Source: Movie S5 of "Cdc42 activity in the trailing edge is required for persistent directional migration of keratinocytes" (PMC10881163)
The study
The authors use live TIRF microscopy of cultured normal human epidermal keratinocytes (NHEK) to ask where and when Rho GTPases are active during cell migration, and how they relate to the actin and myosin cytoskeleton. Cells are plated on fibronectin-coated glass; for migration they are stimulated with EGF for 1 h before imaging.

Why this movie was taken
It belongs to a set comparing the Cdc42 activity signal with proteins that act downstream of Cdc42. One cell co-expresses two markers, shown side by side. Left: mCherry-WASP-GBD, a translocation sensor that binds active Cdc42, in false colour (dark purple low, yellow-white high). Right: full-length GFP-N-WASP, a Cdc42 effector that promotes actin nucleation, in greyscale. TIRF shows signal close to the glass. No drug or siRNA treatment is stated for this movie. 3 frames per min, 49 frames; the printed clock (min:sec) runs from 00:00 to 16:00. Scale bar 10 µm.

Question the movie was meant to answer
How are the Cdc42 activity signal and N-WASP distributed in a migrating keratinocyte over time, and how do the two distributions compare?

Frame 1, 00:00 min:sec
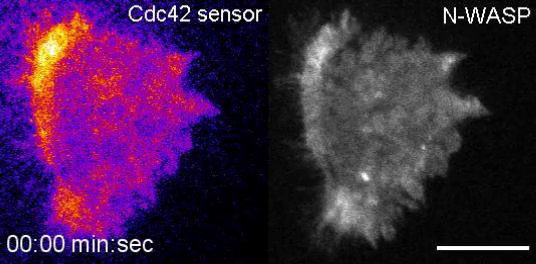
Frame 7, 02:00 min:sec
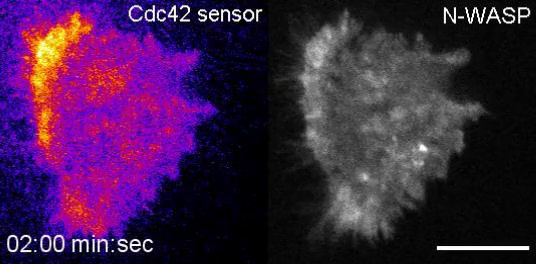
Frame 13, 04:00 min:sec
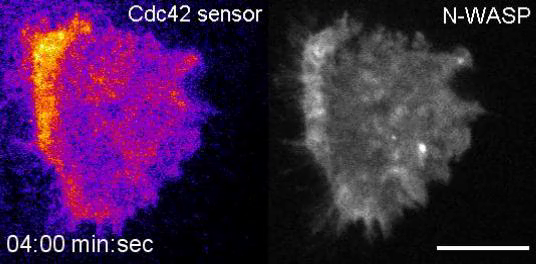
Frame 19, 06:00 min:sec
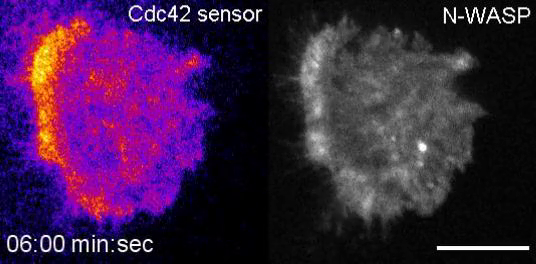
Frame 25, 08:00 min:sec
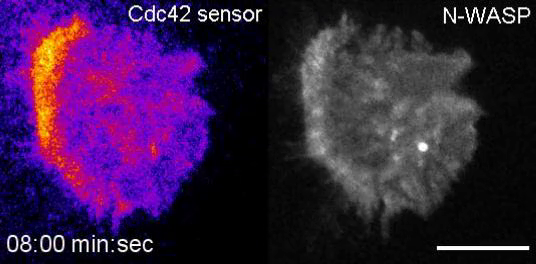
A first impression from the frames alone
Active Cdc42 and N-WASP share a lasting band on the trailing side, not the advancing side. Frames: both signals form a band one to a few micrometres wide along the same side for 16 min. The opposite margin advances without a lasting band. After about 10:00 part of the band moves inward with the withdrawing edge. Knowledge: Cdc42 and N-WASP are usually linked to front polarity and branched actin assembly. Inference: a trailing-edge Cdc42 zone may control retraction, rear adhesion or membrane retention, with N-WASP either actively nucleating actin or merely recruited. Closer membrane contact at the rear could raise both TIRF signals, though the sensor is much more concentrated there than N-WASP.

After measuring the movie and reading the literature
Active Cdc42 and N-WASP mark the cell's rear
In this one crawling skin cell, the switch protein Cdc42 and, more weakly, its partner N-WASP stay concentrated for 16 minutes along the rear edge instead of the front, which is what the source paper itself reports.

Crawling cells are usually drawn with Cdc42 switched on at the front, where it helps build protrusions. In this keratinocyte the first reader saw the opposite: active Cdc42 and N-WASP together along the side left behind. Two tests the claim needs could not be run: no membrane or EGFP reference was imaged in this cell, and no other movie shows N-WASP.

The pixels confirm the pattern in this one cell. The rear sensor peak exceeds the front peak in 49 of 49 frames in all four strips; N-WASP does so in three strips, but in only 35 of 49 frames in the lowest. The sensor band is about twice the cell core and N-WASP 1.38 times. The right margin advances, the lower left withdraws, and after about 10 min the band moves inward.

The band does not report local retraction speed: its brightest part, at upper left, hardly retracts, whereas the fastest-withdrawing corner has only modest sensor.

The sensor band recurs in 6 of 6 further control keratinocytes across five movies, weakly in the S4 myosin cell, and the S4 actin cell hardly moved. It is not seen by eye in two Cdc42-siRNA cells, though siRNA #6 still measures slightly brighter at rear than front in most frames, as does the Rho cell. Rac, MEF and NIH3T3 cells never do.

Closer membrane contact is the main rival. For Cdc42 it is unlikely as the whole cause, because the paper's EGFP-divided profiles keep a 1.6-fold rear excess that knockdown removes. For N-WASP it could supply a good part. Bleed-through is too small: bright N-WASP puncta raise the sensor only 1.25-fold, which scales to under a tenth of the band's excess.

What is seen is location. That the zone controls retraction is inferred from whole-cell knockdown in the paper; in Fig. 3D only siRNA #5 is marked significant for flow. Adhesion control, membrane retention and N-WASP activity at the rear are untested, so the interpretation is only partly supported.

The source paper reports the finding in its title, text and legend, and Fig. 2C shows this same cell with kymographs. It counts N-WASP co-localisation in 65 ± 4% of cells with rear Cdc42. The nearest other paper opened, PMC4766498, describes persistent Cdc42 activity during fibroblast edge retraction. Nothing of substance is left as new. One incidental point: the movie and Fig. 2C scale bars differ about two-fold for the same cell, so absolute widths and speeds are uncertain.

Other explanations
1. Closer membrane contact or geometry raising both TIRF signals: about 5% as the full cause for the sensor, 25-30% for much of the N-WASP band. For: channels also correlate outside the band (0.39), and the Rho cell is slightly brighter at the rear than the front. Against: sensor is 1.4 times more enriched than N-WASP (1.29-1.67); EGFP normalisation and siRNA in Fig. 1. Reference test in this cell not possible.
2. Channel bleed-through: under 5% as the cause. At 82 N-WASP puncta detections (repeated over frames) N-WASP is 2.12 times surroundings and sensor 1.25 ± 0.13, against 0.99 ± 0.14 at random sites. So the puncta do show in the sensor channel, by bleed-through or real Cdc42. Taken wholly as bleed-through (about 22% of relative excess), it gives about 0.08 of the band's 0.96 sensor excess (inference). The reverse direction was not testable.
3. A briefly retracting front: about 3%. Polarity is constant for 16 min here, and for 39 min in S1.
4. Overexpression of GBD or GFP-N-WASP contributing: about 10%. The sensor band occurs without N-WASP co-expression; dose was not tested.

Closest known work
PMC10881163 (source, opened): identical finding, same cell; nothing of substance is left as new. Nearest other, PMC4766498 (opened, passages): fibroblast edges keep Cdc42 active during retraction, MRCK suggested as effector; differs in being the leading edge, FRET sensor, no stable rear band and no N-WASP. PMC6926487 (opened, passages): Dictyostelium WASP keeps active Rac and SCAR from the rear; differs in organism, clathrin pits and GTPase. PMC7971540 (search text only): states the usual front-high Cdc42 view.

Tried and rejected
Local retraction-speed readout: not supported. My earlier by-eye statement that N-WASP puncta are unmatched in the sensor channel was wrong: sensor is raised 1.25-fold there. The earlier rear-peak against front-mean comparison was replaced by peak against peak. Automated axis slicing understates the main-movie band (rear/mid 1.05), probably because its axis is oblique to the band. Seven searches returned no earlier keratinocyte report in their listed hits.

